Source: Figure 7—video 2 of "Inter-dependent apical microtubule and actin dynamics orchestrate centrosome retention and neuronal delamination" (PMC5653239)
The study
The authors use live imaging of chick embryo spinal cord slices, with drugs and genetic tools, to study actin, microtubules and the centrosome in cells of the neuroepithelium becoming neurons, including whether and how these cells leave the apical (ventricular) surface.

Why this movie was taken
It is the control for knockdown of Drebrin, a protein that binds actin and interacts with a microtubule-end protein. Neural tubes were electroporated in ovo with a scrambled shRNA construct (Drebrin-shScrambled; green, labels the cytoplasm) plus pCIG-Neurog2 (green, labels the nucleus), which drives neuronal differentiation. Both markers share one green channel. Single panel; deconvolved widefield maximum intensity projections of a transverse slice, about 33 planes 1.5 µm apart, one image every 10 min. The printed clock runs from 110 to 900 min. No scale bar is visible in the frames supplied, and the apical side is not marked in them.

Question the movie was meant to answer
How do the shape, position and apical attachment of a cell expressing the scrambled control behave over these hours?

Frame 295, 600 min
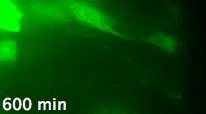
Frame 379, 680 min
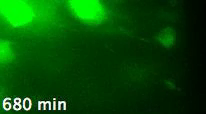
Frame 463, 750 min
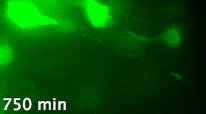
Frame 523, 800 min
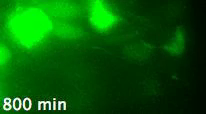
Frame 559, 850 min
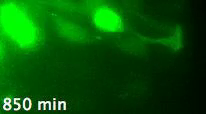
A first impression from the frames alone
The endfoot changes from a spread hook to an in-line bulb with a narrow neck, about two and a half hours before it lets go. Seen: through 330-630 min the thin process ends in a small hooked or V-shaped foot lying partly along the margin. At 640 min it is nearly lost. From 650 min it is a slender streak in line with the process, with a small separate spot on its apical side. The bulb brightens and the spot dims before the bulb leaves at about 800 min. Established: newborn neurons in this tissue constrict the apical process by actomyosin and shed the tip. Inference: the end of lateral spreading could mark shrinkage of the apical contact, so commitment to release might begin near 640-650 min, long before separation. The long hold with a nearly closed neck suggests that constriction and final severing are separable steps. The spot is close to the noise, so shedding is not proven.

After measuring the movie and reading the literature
Nerve cell's foot pinches, waits, then lets go
In this one control cell the foot turns in line with its process, with a small speck beyond it, about two and a half hours before the cell pulls away, and the speck is the piece that the authors' own figure already labels as cut off.

First, what is missing or came out against the idea. The claim that lateral spreading ends at 640-650 min needs a fall in width along the margin. The margin is near vertical in the frame, and the foot's vertical extent is 6-12 px before and 7-10 px after, with no clear drop. Whether apical area shrinks, the neck contracts or the membrane is cut needs junction, actin and membrane markers or raw stacks, which are not available. The long wait is seen in 1 of 3 cells.

What is seen: in this one control cell the foot's long axis jumps from -2 to 30 degrees between 640 and 650 min and then stays in line with the process at 27-46 degrees until 800, while its peak rises from 23 to 39 grey levels. A spot lies beyond it, at 6-24 grey levels from 650 to 790 against 1-3 in matched control sectors. At 800-810 the bulb leaves at roughly 1 um per minute, and a faint spot remains near its old place.

The spot is explained. The authors' figure shows this same cell and marks its abscission site at 530 min and the withdrawing process and abscised particle at 680 and 770 min. A resolved particle followed by withdrawal is seen in 3 cells in 3 movies, counting this one; the sampled knockdown cell shows none.

The timing claim fails. The two-lobed foot is present well before 640, and the authors place abscission at 530. The sharp step has a confound: the neighbouring foot goes from wide to round at 630 and a nucleus dims at 590-650, so slice tilt probably contributes. It is unlikely to be the whole cause, because the neighbour spreads again while this foot stays in line.

The claim that constriction and severing are separable is untested. The signal between bulb and spot falls to 3.7 at 690 but is 9.5-15 at 700-730 and 2.4-6.7 at 740-780. Counted from 740, the wait is about 60 min, close to the 20-50 min of the two other cells; counted from first resolution it is 110-150 min. A thin tether explains either.

Shrinkage of the foot and withdrawal of lateral protrusions before delamination are already in print, as are the build-up of cytoskeleton before abscission and the thinned bridge. What is left as new is one cell's angle trace and delay, which does not support a general claim.

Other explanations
1. Tilt or focus change (about 15% as main cause of the step, about 50% as contributor). FOR: neighbour foot goes from wide (aspect 1.7-2.1, 22-28 px at 600-620) to round (1.06-1.15, 15-17 px at 630-660), its process fades, and an upper nucleus dims at 590-650 and recovers at 660. AGAINST: it changes 20 min earlier, its peak does not jump (126 to 131), projections cover about 50 um, and it spreads again by 780-820 while this foot stays in line. Deciding test, the raw z-stacks, cannot be run.
2. Spot is another cell's debris (about 5%). FOR: single channel, projection. AGAINST: continuous with the foot at 530-670, turns and travels with it.
3. Noise or compression (under 3%): spot is several times the control maxima at 650-790.
4. Pause after severing, or a hold on an intact thin neck: cannot be separated; the neck signal at 700-730 favours the intact neck, but blur is possible.

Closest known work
Nearest: PMC5653239 (source, opened): same cell and particle, same order; does not measure foot angle or delay. PMC8995095 (opened, passages): in chick spinal cord, TuJ1-positive cells still attached have smaller feet and shorter, thinner lateral protrusions, so protrusions are said to be withdrawn before delamination; fixed en face tissue for that point, no single-cell timing. PMC5945229 (opened, passages): apical area falls first, N-cadherin later; fixed tissue. PMC7252506 (opened, passages): ciliary membrane shed at abscission; different marker. PMC7892903 (abstract only). Das and Storey 2014 not found in the open collection. Left as new: only the angle trace and delay of one cell.

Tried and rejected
Repeated frames as cause of the step: 640-650 is a true new time point. Spot as noise: rejected. 'Nearly lost at 640': rejected. Earlier claim in my first draft of a stable gap from 690: withdrawn, because the neck signal returns at 700-730. Whole-field phase correlation gave about zero shift although feet visibly move; no positive control, so not used. Dating constriction from peak height: abandoned, brightness varies at 480-630 without matching shape change.

